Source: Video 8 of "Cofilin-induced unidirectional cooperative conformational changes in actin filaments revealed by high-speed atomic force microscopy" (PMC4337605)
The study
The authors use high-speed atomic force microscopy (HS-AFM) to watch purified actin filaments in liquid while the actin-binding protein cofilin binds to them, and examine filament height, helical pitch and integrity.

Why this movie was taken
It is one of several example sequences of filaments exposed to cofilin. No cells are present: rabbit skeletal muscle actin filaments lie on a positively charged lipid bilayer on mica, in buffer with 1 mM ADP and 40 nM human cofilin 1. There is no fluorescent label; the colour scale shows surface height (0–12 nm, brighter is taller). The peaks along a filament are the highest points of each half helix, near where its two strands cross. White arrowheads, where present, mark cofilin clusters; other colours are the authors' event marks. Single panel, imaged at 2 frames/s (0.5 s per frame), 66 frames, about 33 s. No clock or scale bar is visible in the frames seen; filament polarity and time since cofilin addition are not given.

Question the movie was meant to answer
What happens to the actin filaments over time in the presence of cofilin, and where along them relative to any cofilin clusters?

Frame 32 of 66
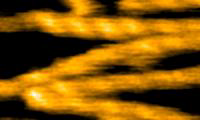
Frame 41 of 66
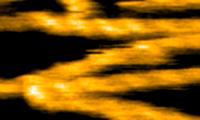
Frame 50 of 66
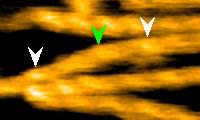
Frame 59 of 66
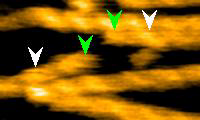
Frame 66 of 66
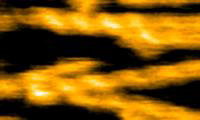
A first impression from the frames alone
The filament severs in a bare zone between clusters, more than one half helix from either. Seen: the filament is continuous at frame 56 and cut by frame 57, about 1.3 bare half helices from the outer cluster peak and nearly two from the inner. The failing stretch has bare height and spacing. Established: severing is often placed at boundaries between decorated and bare actin. Inference: strain from two flanking clusters, sparse undetected cofilin or tip force could each explain a remote break. The authors mark the event, so it is central but not undescribed.

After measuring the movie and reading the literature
Actin filament snaps away from visible cofilin patches
In one event, an actin filament breaks within half a second at a spot that looks free of cofilin, about 45 nm from the nearest visible cofilin patch; the authors titled, marked and counted this rarer kind of break themselves.

What could not be tested comes first: no label shows whether cofilin sat at the break, no S1 gives polarity, and no cofilin-free ADP filaments were scanned at this rate. The cause therefore stays open.

Actin filaments bound by cofilin tend to break where decorated and bare stretches meet. The first reader noted one that broke in a bare stretch instead. For this single event that is correct. The filament is whole in frame 56 and in two pieces in frame 57. Two bare peaks lie between two taller ones, with spacings of 37.8, 35.4 and 41.0 nm, and 28.1 nm beyond the outer tall peak. The bare peaks match a neighbouring bare filament in colour-derived height. The cut ends place the break 43-48 nm from the outer cluster peak and 66-70 nm from the inner. No thinning preceded it.

Two things weaken it. The break lies only a few nm past the first bare crossover, so "more than one half helix" is satisfied narrowly. The inner "cluster" sits where filaments converge, and Figure 6C marks only the outer one.

It is not a one-off: the authors mark five further far breaks in 3 of the 4 other movies I opened. Marked clusters flank the break on both sides in 3 of the 6, and on one side in 3, so two flanking clusters are not needed within the field seen.

I favour, without proof, sparse cofilin that AFM cannot see on a filament held bent among its neighbours. The new ends lay about 20 nm apart sideways within a frame, the authors report no severing without cofilin, and published work shows that twist constraint raises severing. Against it, the paper saw no severing at four single cofilin-rod molecules. Cluster strain is a rival, since the half helix facing the break is long and the one behind the cluster short. But a long side faced the break in only 2 of 6 far breaks, and this paper and later modelling hold that twist changes are short ranged. Tip damage or spontaneous breakage remains open.

The finding is the stated point of the movie: its title says so, Figure 6C shows it, Figure 6D counts the class, and the text calls it very rare, 3 of 22 at 40 nM. What I add is a distance, the lack of a visible precursor and the narrow margin. Labelled cofilin at far breaks, with matched cofilin-free ADP filaments, would decide it.

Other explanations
1. Strain from visible clusters, or torsion and bending alone (about 25%). For: half helices beside the outer cluster are unequal (41 and 28 nm), like Table 1's long barbed-side and short pointed-side neighbours; marked clusters flank the break on both sides in 3 of the 6 far breaks (Video 8, Video 10 sequence 7, Video 11). Against: only one side is marked in the other 3 (Video 9 sequences 3 and 4, Video 10 sequence 5), though the field is limited; the half helix beyond is normal (35.4 nm); the paper says propagation does not exceed half a helix.
2. Tip force or spontaneous breakage of ADP filaments (about 25%). For: ADP filaments incubated 30 min were shorter and apparently depolymerising; no matched control. In the control frames I sampled I saw no clear break, but overlapping filaments leave frames 20-28 hard to read. Against: gentle tapping (2 nm, set point above 0.9); most breaks in the dataset lie near clusters.
3. Boundary break called far (about 5%). Site a few nm past the first bare crossover; cluster ends were not located better than half a helix.
Separate caution: the inner "cluster" sits where filaments converge, and Fig. 6C marks only the outer one.

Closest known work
PMC4337605 (source, opened): same event, classified and counted. Left over: a distance in nm, no visible precursor, and the narrow classification margin.
PMC11296705 (opened at passages; later HS-AFM from related authors): severing at or near the cofilactin/bare boundary through a C-actin-like to G-actin-like transition; the passages read do not treat far breaks.
PMC7961102 (opened at passages): simulated fast and slow boundaries, very short-ranged twist change; concerns boundaries.
PMC10949937 (opened at passages): severing at boundaries, four times more at the pointed side; twist constraint raises severing up to 100-fold (citing Wioland 2019b); fluorescence, fascin bundles.
PMC10111394 (opened at passages, review): cofilin severs bent regions more efficiently, citing Wioland 2019. That primary paper was not found in the search and not read.

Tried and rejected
Splice or drift as cause: no, the field shift is at frames 22-23 and neighbouring filaments stay put at 56-57. Slow thinning before the break: none beyond noise. Sideways drift of the break site before severing: dropped, the overlaid green arrow tip could contaminate the window. Automatic outer-end position in frame 56 (x=93): not a real end, the filament is still intact there. Far breaks always on the long-pitch side: came out against, 2 of 6. Long in Video 8 (41 against 28 nm) and Video 9 sequence 4 (25.4 against 16.5 px; bare about 23); normal in Video 9 sequence 3 (35 nm) and Video 11 (about 17.5 px; bare about 17); possibly short in Video 10 sequence 7 (about 15 px, bare about 18.5, with a missed peak); unreadable in Video 10 sequence 5. End recession as a polarity readout: suggestive only, because the piece merges with the top filament.

